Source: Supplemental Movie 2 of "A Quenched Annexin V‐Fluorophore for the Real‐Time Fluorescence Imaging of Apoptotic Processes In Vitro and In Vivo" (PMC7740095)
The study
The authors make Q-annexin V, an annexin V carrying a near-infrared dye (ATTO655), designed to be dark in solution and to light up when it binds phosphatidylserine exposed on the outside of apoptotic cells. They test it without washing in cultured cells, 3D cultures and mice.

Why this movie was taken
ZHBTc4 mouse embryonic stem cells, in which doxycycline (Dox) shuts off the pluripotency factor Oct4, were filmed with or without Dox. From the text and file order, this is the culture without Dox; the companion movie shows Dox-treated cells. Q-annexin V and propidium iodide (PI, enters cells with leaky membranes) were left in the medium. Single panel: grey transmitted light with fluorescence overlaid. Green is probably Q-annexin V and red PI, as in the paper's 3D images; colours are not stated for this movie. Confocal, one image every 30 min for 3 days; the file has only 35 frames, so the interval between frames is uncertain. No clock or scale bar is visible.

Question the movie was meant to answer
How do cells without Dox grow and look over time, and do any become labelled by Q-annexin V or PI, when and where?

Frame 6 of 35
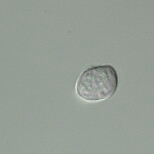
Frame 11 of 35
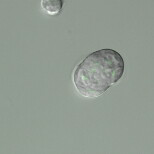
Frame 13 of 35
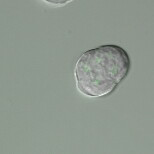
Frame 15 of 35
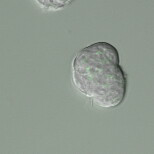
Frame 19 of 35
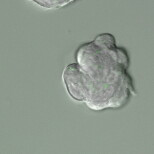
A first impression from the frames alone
The colony loosens and recompacts on a strict five-frame rhythm that involves more lobes as it grows. Seen: deep lobing at frames 4, 9, 14 and 19, with most clefts closed by the next frame. About three, two, four and six lobes are visible in turn. Frame 24 falls on the same beat and shows a squared outline with new blunt protrusions and spikes, a weaker form of the same event. Frame 34 is smooth, so the rhythm fades or becomes hidden in the larger dome. Known: sister stem cells have similar cycle lengths, and mitotic cells round up and loosen contacts. Inference: the clone may divide in partial synchrony, so that the whole colony briefly decompacts and then reseals. The exact regularity also needs an external cause ruled out, such as temperature, feeding or stage handling.

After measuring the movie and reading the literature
Young stem cell colony turns lumpy, then reseals
One mouse stem cell colony turned lumpy and smoothed over four times, about ten hours apart, early in a movie; this is close to its doubling time, so loosely synchronised cell divisions are a likely but untested cause.

The test that would settle this, a nuclear or mitosis marker in several clonal colonies, cannot be run on these files, and the test of strict rhythm came out against it. Over periods of three to eight frames, a five-frame beat does not beat chance (p = 0.12-0.24), with imperfect masks.

What is seen is real but smaller. One colony lobes deeply four times, at frames 4, 9, 14 and 19. Solidity falls to about 0.95 there, against 0.97-0.98 in smooth frames. The next frame is smooth in three of four cases. Frame 15 is as indented as 14, frame 18 bulges already and notches return at 23. Frame 24 is a different change: spikes and flat cells appear and stay. Frame 29 shows nothing comparable. Deep lobing therefore falls on 4 of 7 beats in the file. Repeated frames, stage jumps and blur do not explain it, but a shift of optical section cannot be fully excluded.

A biological reading is attractive because of timing. Figure 4b matches the movie at about two hours per frame (by eye), so the beat is about ten hours. The colony's volume proxy doubles in 5.6 frames, about eleven hours. Published mESC cycles in serum are 11-14 h, and related mESCs have been filmed dividing together about every nine to ten hours, with fading synchrony. Dividing surface cells that round up and re-adhere would make such lobes. I give this about 50%; division, its synchrony and loosened contacts are all inferred.

The main counter-evidence is size. The starting object is about 26 um across by the figure bar, wider than the 18 um round dead cells in the companion movie, so it is probably already several cells. By frame 19 there should be tens of cells, so six lobes cannot mean that the whole colony divides at once. Irregular surface movement, made to look regular by choosing frames afterwards, is the main rival at about 35%.

An external pulse looks unlikely: the neighbour's rim is smooth at 14 and 19 and the Dox-treated colonies keep no such beat. But the neighbour is ragged at 9, only its rim is visible, and a common clock is unstated. No other healthy colony is available, so the finding repeats in 0 of 1 comparable movie.

The paper does not mention the behaviour in the passages read, and Figure 4b skips all four lobed frames. Sister synchrony and mitotic rounding are known. All that might be new is that a plain outline shows the beat, resting on one colony and four episodes.

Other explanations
(1) Irregular surface rearrangement or crawling that looks periodic after choosing frames: about 0.35. For: three intervals only, p = 0.12-0.24 over all periods, off-beat frames 15, 18 and 23. Against: the four deepest-looking episodes are evenly spaced near the doubling time. (2) Changing optical section or rotation of a lumpy colony: about 0.08. For: lobes at 9 and 19 look out of plane, and the centroid jumps at 9 (row 82 to 73). Against: outline changes and sharpness does not drop; no z-stack to test it. (3) External pulse (temperature, light, stage): about 0.05. Against: the neighbour's visible rim is smooth at 14 and 19 and disturbed at 16, 17, 20 and 22; +Dox right colony is smoothest at 4, 12 and 20. For: the neighbour is ragged at 9, the +Dox left colony is lobed at 8-10, and a shared clock between wells is not stated, so this is not excluded. (4) Blebbing or apoptosis: about 0.02; colony survives and no lobe is labelled.

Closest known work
Nearest, opened: PMC5833898, mESC lineages on E-cadherin; sisters and granddaughters divide together about every 9-10 h, weakening with successive divisions. Same: interval and fading. Differs: separated single cells, no 3D colony outline. What would be left as new is only that a colony's plain outline shows the beat, and that is not established here. Others opened: PMC6541595, clonal mESC colonies filmed after 48 h, sister cycle lengths strongly correlated and cousins mildly, colony area and density tracked; no periodic lobing in passages read. PMC8349555, divisions at the periphery of mESC 3D colonies, rounding and uneven E-cadherin; no colony rhythm in passages read. PMC7594744, mESC sisters stay bridged and share exit timing. Abstract only: PMC4320234. Searches on colony oscillation and embryo decompaction gave no direct match.

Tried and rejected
Red-minus-green segmentation failed at 11-14 from a background colour gradient. A looser gradient mask blurred clefts and merged the neighbour at 27 and 30. Automatic cleft counting does not give stable lobe numbers. First parameter sweep crashed; its repeat has faulty masks at some frames. Strict five-frame period not supported. Frame 24 rejected as the same event. Single founding cell unsupported by size. Dox movie rejected as a replicate: its colonies are knobbly throughout.

